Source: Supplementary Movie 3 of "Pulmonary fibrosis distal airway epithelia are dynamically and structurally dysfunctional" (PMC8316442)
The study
The authors grow primary human airway epithelial cells, taken from small (distal, under about 2 mm) airways of people with idiopathic pulmonary fibrosis (IPF) or of control donors without chronic lung disease, as layers on porous Transwell membranes. Once confluent, the apical medium is removed so that the layer sits at an air-liquid interface (ALI) and matures over days. They film the layers and measure cell movement and shape.

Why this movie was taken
It is one of a set of four, control and IPF layers at day 4 and day 14 of ALI. This one is a control layer at day 14, with no drug or ligand added. Single panel, phase contrast, 20x, no fluorescent marker, so grey texture is the cell layer itself. One image every 5 min for 200 min; the red clock at top left reads hours:minutes (00:05 to 03:20). Scale bar 100 µm.

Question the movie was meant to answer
How much, if at all, do cells in a control layer move at day 14 of ALI, and in what pattern across the field?

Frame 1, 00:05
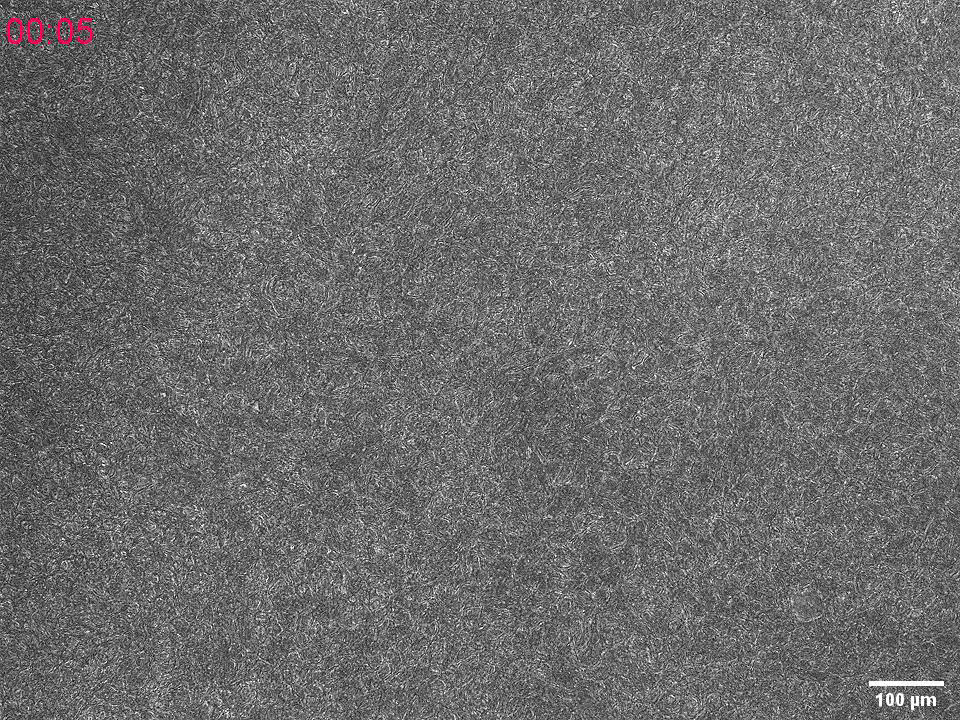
This is a sheet of human small-airway epithelium from a donor without chronic lung disease, fourteen days after its apical surface was exposed to air. Basal cells anchor such a layer to the porous membrane and act as its progenitors. In comparable cultures, air exposure drives some of them to become secretory and ciliated cells, building a pseudostratified barrier sealed by apical junctions; no marker here shows how far that has gone.

Neighbours are coupled through cadherin junctions and actomyosin, so any cell that crawls on the membrane must drag or slip past others. In other airway cultures, maturing layers pass from a fluid-like, unjammed state, with cells streaming in groups, to a jammed one where each is caged by its neighbours. The movie asks which state this layer is in.

The cells cover the whole field with no gap or free edge, so any movement would have to be rearrangement within a packed sheet rather than wound closure. Fine texture hides most individual outlines, probably because stacked cells overlap in phase contrast. Short curved lines form local whorls, perhaps aligned cell borders or a trace of earlier flow, but one frame cannot reveal present movement.

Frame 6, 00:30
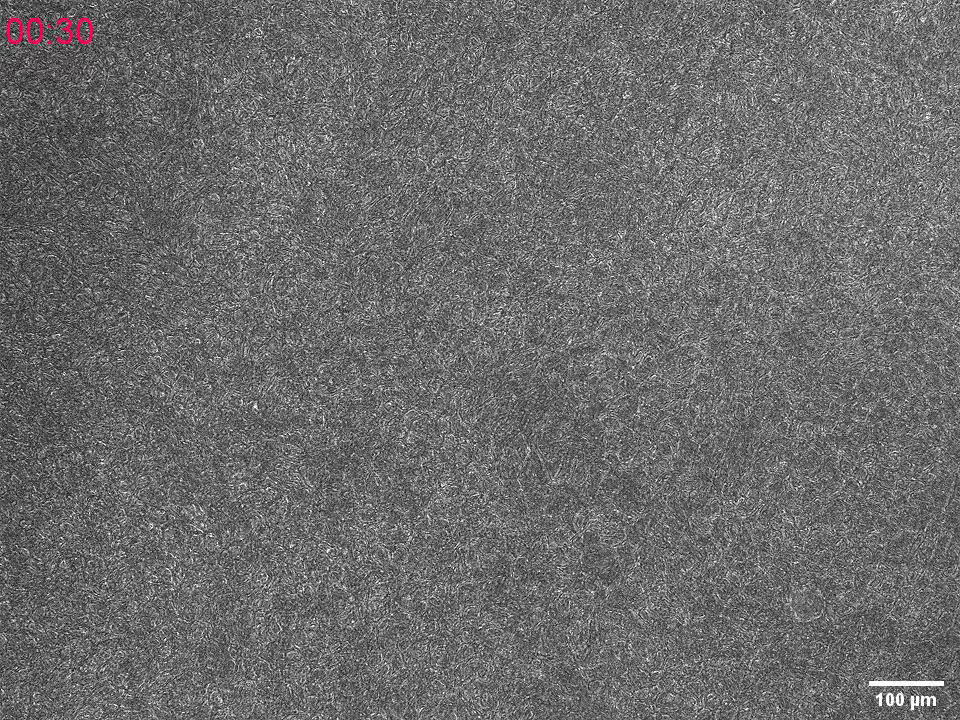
The layer shows no streaming, swirling or gap over these 25 minutes, but it is not perfectly still. Local patches of the sheet shift by about 0.5 µm, typically, and by 2 µm at most. The cells at the shaded margin of the field and a group toward the lower right already lean in different directions, at roughly 1.5–2 µm per hour, so this is not the culture dish drifting. A small bright spot left of centre and a rounded outline near the lower right edge stay put to within about 3 µm.

This fits a nearly jammed sheet, in which junctional adhesion and tight packing probably cage each cell, so that its traction on the membrane is mostly balanced by its neighbours and only a small imbalance is left to pull groups slowly along. The fine texture changes only partly between images and stays recognisable for tens of minutes, so it can be followed.

The interval is short, and the shift is a small fraction of a cell diameter. Whether the creep keeps its direction, as real migration would, or is a fluctuation inside the cage cannot be decided yet.

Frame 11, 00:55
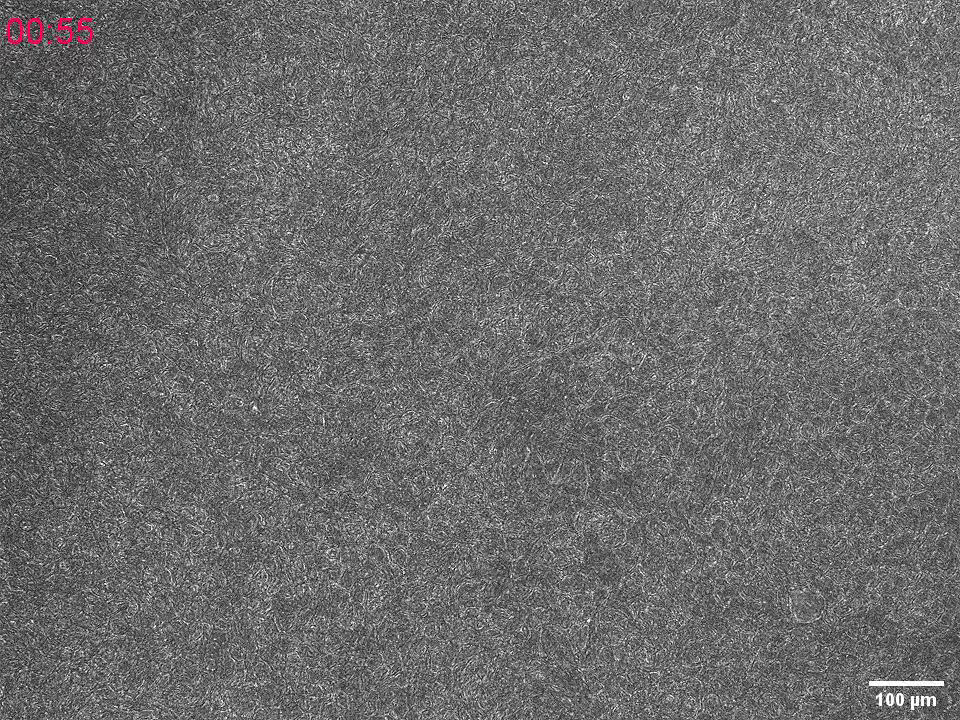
The sheet creeps on without flowing: 50 minutes after the start there is no stream, rotating whorl or gap, but the patches that leaned earlier keep moving the same way. The typical patch has gone about 0.9 µm and the fastest about 4 µm. The cells at the shaded margin move outward at about 1.5 µm per hour, and those in a band beside the bright spot begin to move the opposite way at about 1 µm per hour. The spot and the rounded outline still sit within about 3 µm of where they began, so two fixed marks do not set the limit for the whole sheet.

A direction kept for 50 minutes argues for slow collective movement rather than cells only jostling in place. In bronchial cultures described as jammed, cells show only occasional small local motions, too small to leave their cages or rearrange with neighbours (PMC7542457). These displacements are still well under a cell diameter and fit that description. Neighbours probably move together, but individual borders are too obscure to exclude an occasional local exchange, or different movement in the basal cells beneath.

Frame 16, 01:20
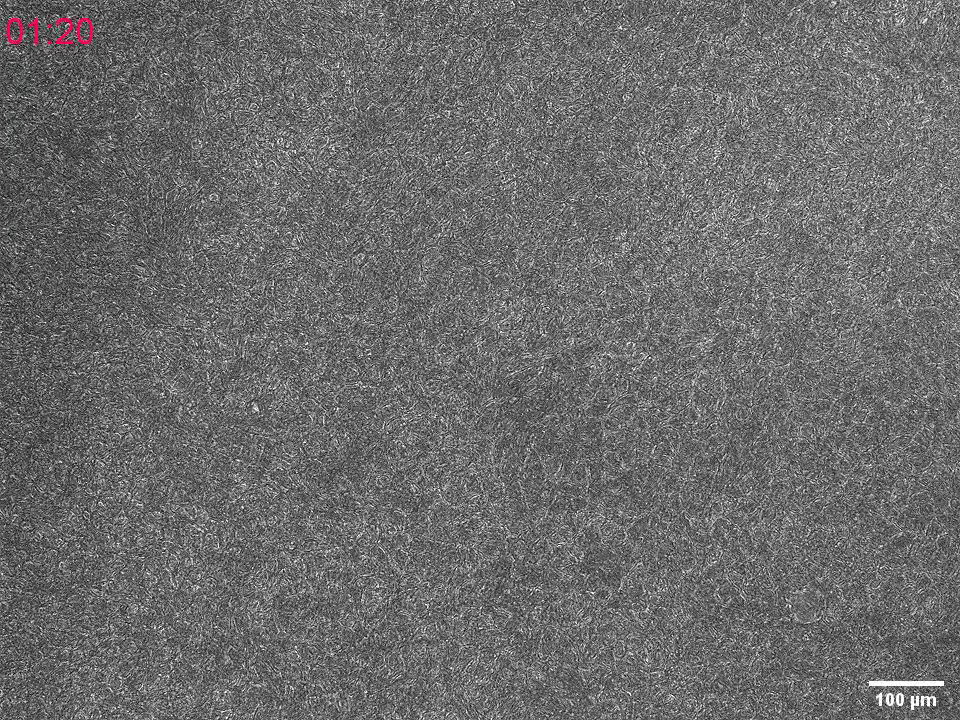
Slow creep speeds up at the shaded margin, where cells now move outward at about 2.5 µm per hour, while a band beside the bright spot moves the opposite way at nearly 2 µm per hour. Over 75 minutes the typical patch has gone about 1.2 µm and the fastest nearly 6 µm. These groups are moving apart, so the sheet between them is being gently stretched, sheared or rearranged, even though nothing streams, rotates or opens. Contractile or crawling forces that are almost, but not quite, balanced between neighbouring groups would do this; force itself is not measured here.

The bright spot, the rounded outline toward the lower right and a small ring in the upper left all stay within about 3 µm. They lie where the sheet moves little or may not be attached to the moving cells, so their stillness says little about the faster patches.

Much of the fine texture lasts for tens of minutes and is carried along with the cells. Beating cilia, if present, would be caught at unrelated phases in images five minutes apart, so they could account at most for the part that changes every image; focus and noise could too.

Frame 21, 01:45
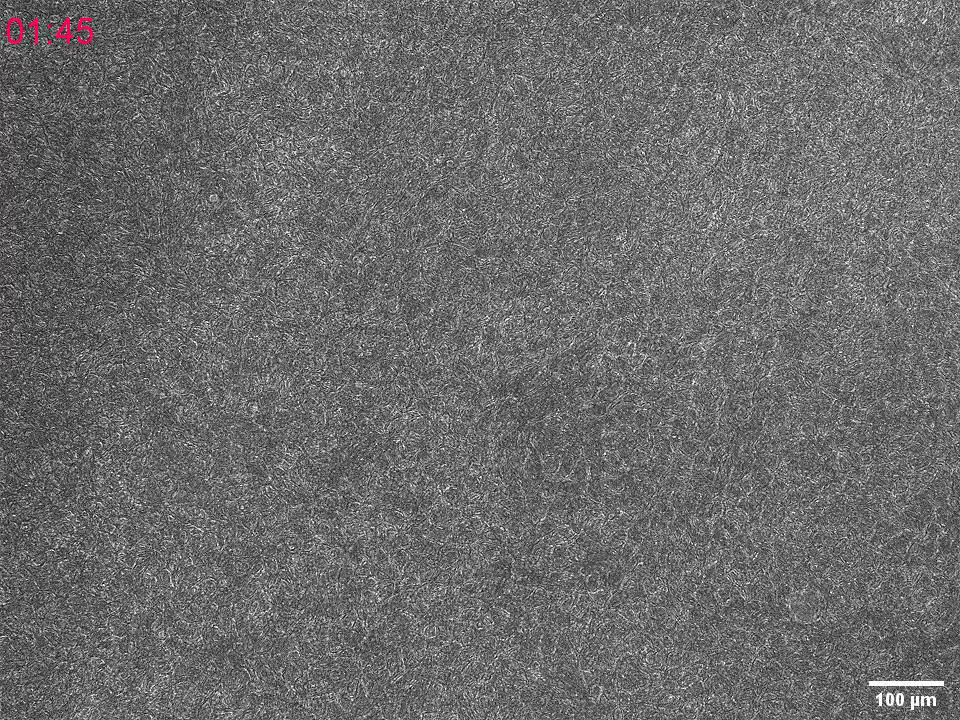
The layer keeps creeping in patches, fastest at the upper part of the shaded margin, where cells move outward at about 3 µm per hour, the quickest this group has gone so far. Beside the bright spot and toward the lower right, other groups keep moving the opposite way at 1.5–2.5 µm per hour. By 100 minutes the typical patch has gone under 2 µm and the fastest about 7 µm, still less than a cell diameter, with no stream, rotation or gap. In another study of airway cultures, an average of 1.8 µm per hour marked a layer as migratory, and some layers exceeded 5 µm per hour (PMC13213797). Most of this sheet is below that line and only patches cross it, so it behaves as jammed but slowly yielding.

The bright spot dims from about 01:40 without moving, while the nearby ring becomes its clearest. The two do not change together, so a focus change is not a full explanation; apical debris or a rounded cell tilting or flattening would also fit. One fading mark is no evidence of cell extrusion or migration.

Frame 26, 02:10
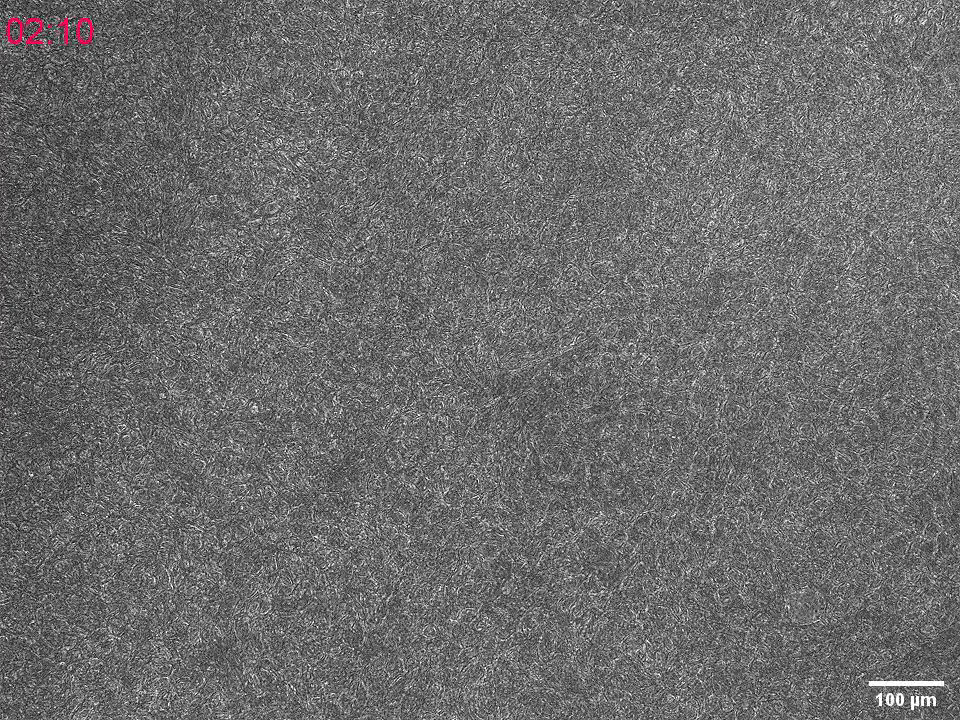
An oval, bright-rimmed body about 15 µm across appears among the cells at about 01:50, roughly 80 µm from the small ring, with a bright streak running alongside it. It is clearest from 01:55 to 02:05, fading by 02:10, and it stays in one place. A body of this size could be a cell that has rounded up, in mitosis or on its way out of the sheet, or a droplet of mucus or loose material settling on the surface; no division or departure is seen. The small ring is fainter than at 01:45 but still there, in the same position.

The sheet around them goes on creeping. The cells at the shaded margin move outward at about 2 µm per hour or a little more, and the band beside the bright spot keeps its opposite direction at about 1.4 µm per hour. Over 125 minutes the typical patch has gone 2 µm and the fastest nearly 9 µm, close to a cell diameter, still with no stream or gap. The bright spot remains dim and has not moved. Directed creep this slow would be expected if cells yield to their neighbours' pull without freely passing them, but single exchanges cannot be seen.

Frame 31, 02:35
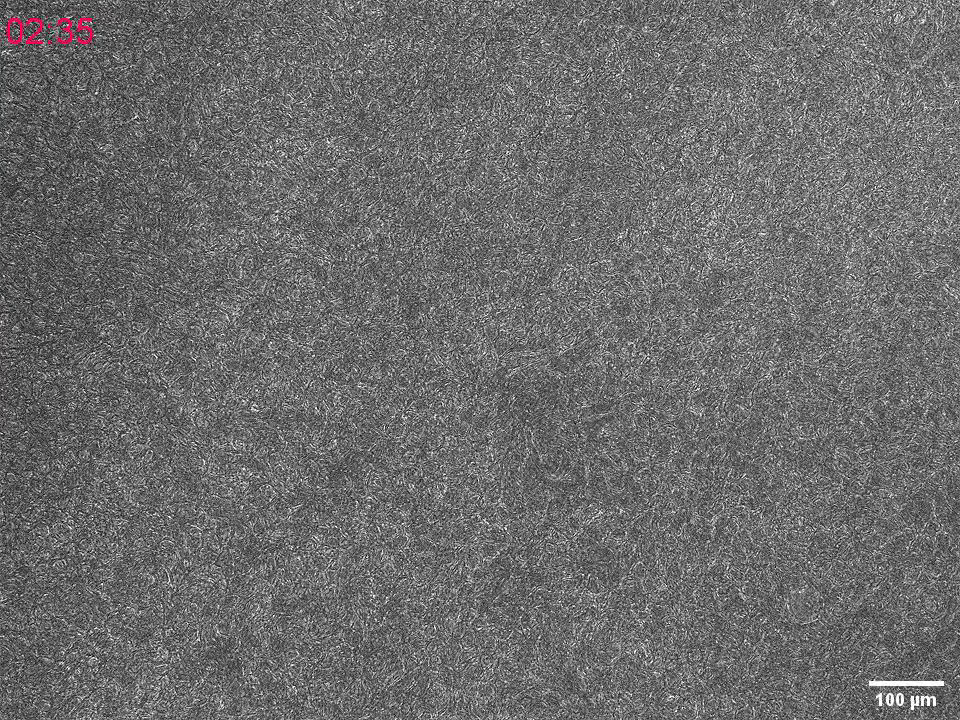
Two rounded marks in the sheet disappear during this interval while the layer keeps creeping. The oval, bright-rimmed body is gone by about 02:20, and the small ring fades from 02:25 and cannot be recognised with confidence by 02:35; no displaced copy of either is seen. Rounded cells flattening back in or leaving, or loose apical material clearing, would all look like this, so it is not evidence of extrusion.

The flow pattern is shifting slightly: the outward movement at the upper part of the shaded margin has slowed to about 1.4 µm per hour, while lower on the same margin it continues at about 2.5, and the band beside the bright spot holds its direction at about 1.5. Over 150 minutes the typical patch has gone 2.4 µm and the fastest about 10 µm. No group streams or rotates, and no gap opens.

Just right of the centre, short flat streaks bordering a darker patch become clearer while a long oblique streak weakens. The patch lies among cells moving only about 1 µm per hour, so this is a local change in surface relief, mucus or focus rather than a turning cell group.

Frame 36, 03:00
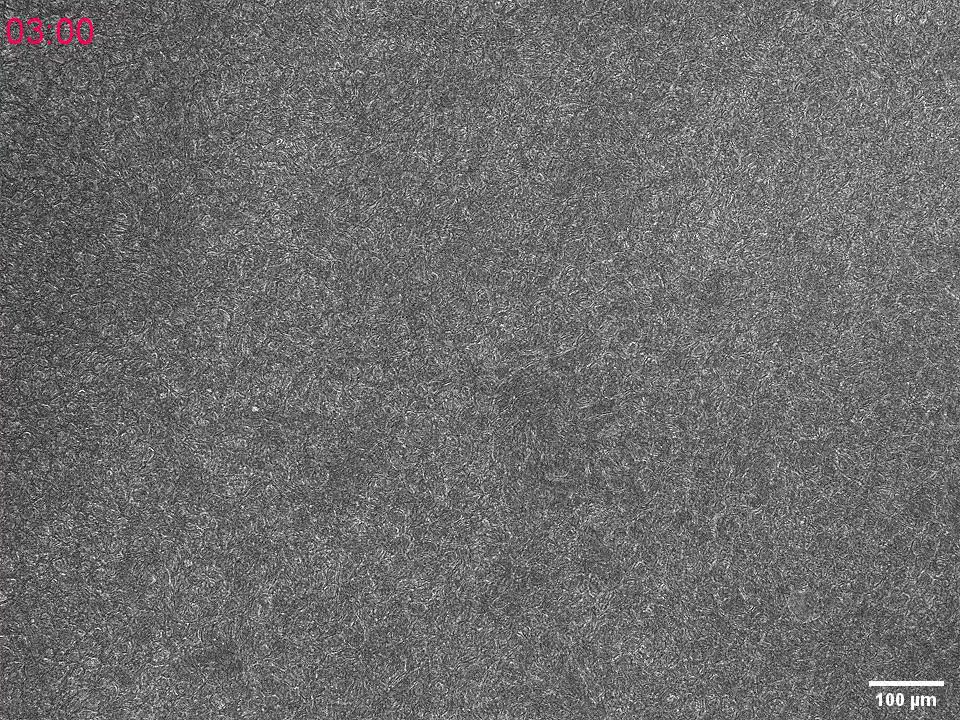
The sheet is slowing at the upper part of its shaded margin, where outward creep has fallen to about 1 µm per hour, while the band beside the bright spot still moves at about 1.4 µm per hour in its original direction. Over 175 minutes the typical patch has gone under 3 µm and the fastest about 11 µm, roughly one cell diameter, with no stream, rotation or gap. The epithelium therefore yields locally but stays closed, as a barrier layer must, although neither junctions nor barrier function is measured here. The rounded outline toward the lower right has moved less than 3 µm, as the cells around it have.

The bright spot brightens again at 02:55–03:00, more compact than before and in the same place, after about 80 minutes of being dim. Bright points elsewhere do not become more numerous at that time and the layer as a whole is no sharper, so this looks like a change in the spot itself, such as a particle or rounded cell turning, rather than a shared focus shift. Just right of the centre, the flat streaks persist and an oblique one is visible again; nothing there rotates. Local exchanges and basal crawling beneath remain unresolved.

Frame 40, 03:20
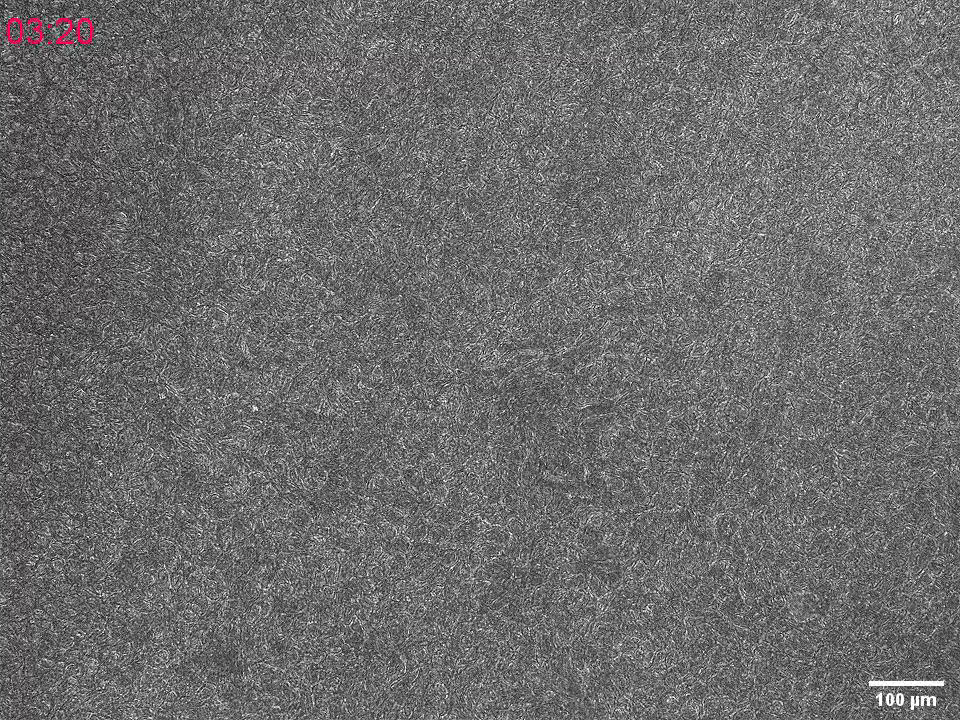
The layer ends the recording jammed by the usual standard, but it has crept. Over 195 minutes the typical patch has gone about 3 µm, or 1 µm per hour, one in ten has gone 7 µm or more, and the fastest have gone about 12 µm, roughly one cell diameter. The outward movement at the shaded margin has now stopped, while the band beside the bright spot still moves at about 1.3 µm per hour. No group has streamed or rotated and no gap has opened.

The bright spot is still bright and within about 3 µm of its starting place, although cells some 50 µm away have crept about 10 µm, so it does not report how far the cells move. The rounded outline toward the lower right is fainter but has not left its place.

The movie's answer is therefore slow, patchy creep with a pattern: groups roughly 100–200 µm across move together and differ in direction from those further away. Adhesion and crowding probably keep it slow, but the movie cannot identify the mechanism, and neighbour exchanges or separate movement of the basal cells could have gone unseen.

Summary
Small-airway epithelial cells form a continuous sheet whose basal cells anchor it to the porous membrane. In such layers, adhesion and actomyosin couple neighbours, so a cell can travel only by dragging others or exchanging places with them. In other airway cultures, maturation takes cells from a fluid-like, streaming state to a jammed one.

This control layer was jammed but not motionless from 00:05 to 03:20. No stream, rotating group or gap appeared, yet the typical patch of the sheet crept about 3 µm in 195 minutes (1 µm per hour), and the fastest about 12 µm. Groups roughly 100–200 µm across moved together. Cells at the shaded margin moved outward, fastest in its upper part at about 3 µm per hour between 01:20 and 01:45, and had stopped by the end; a band beside the bright spot moved the opposite way, steadily from about 00:30. The bright spot and the rounded outline near the lower right stayed within about 3 µm, so they understate the motion elsewhere. An oval body came and went between 01:50 and 02:20, and a small ring faded by about 02:35. Adhesion and crowding probably keep the creep slow, but neither was measured.

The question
Control cells at day 14 move very little, and in patches rather than streams. Comparing texture within a patch over 30 to 90 minutes shows this best; comparing only the fixed marks hides it.

The average is below the 1.8 µm per hour that another airway study used to call a layer migratory (PMC13213797), although some patches exceed it. In jammed bronchial controls, typical displacement over 3 hours was only about 0.8 µm by a different method (PMC7026004), so this layer may be creeping somewhat more. In the paper's companion movie of a control layer at day 4, the same kind of measurement gives about 10 µm per hour with wide streams; one movie of each cannot establish the difference. The depth of the moving texture, rare neighbour exchanges and separate basal crawling remain unknown.

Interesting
1. Neighbouring groups creep in different directions in a layer that counts as jammed. Slow relaxation of unbalanced tension, slow crawling of basal cells or growth pressure could drive it. Confidence in the motion is high and in its cause low. Labelled nuclei and junctions, followed by confocal imaging for a day with and without myosin inhibition, would show whether neighbours change.

2. The rounded outline near the lower right spans roughly 40 µm, wider than a typical columnar airway cell. It could be a flattened, squamous-like cell, a mucus droplet or a membrane flaw. Its persistence is certain, its identity unknown. A gentle apical wash, then confocal imaging of ZO-1, nuclei and keratins, would separate these.

3. Two rounded bodies are transient: a ring about 10–13 µm across, clearest around 01:45, and an oval about 15 µm across, seen for about half an hour. They could be rounded cells, in mitosis or being extruded, or loose apical material; confidence is low. Z-stacks with markers for nuclei, phospho-histone H3 and cleaved caspase-3 would help.

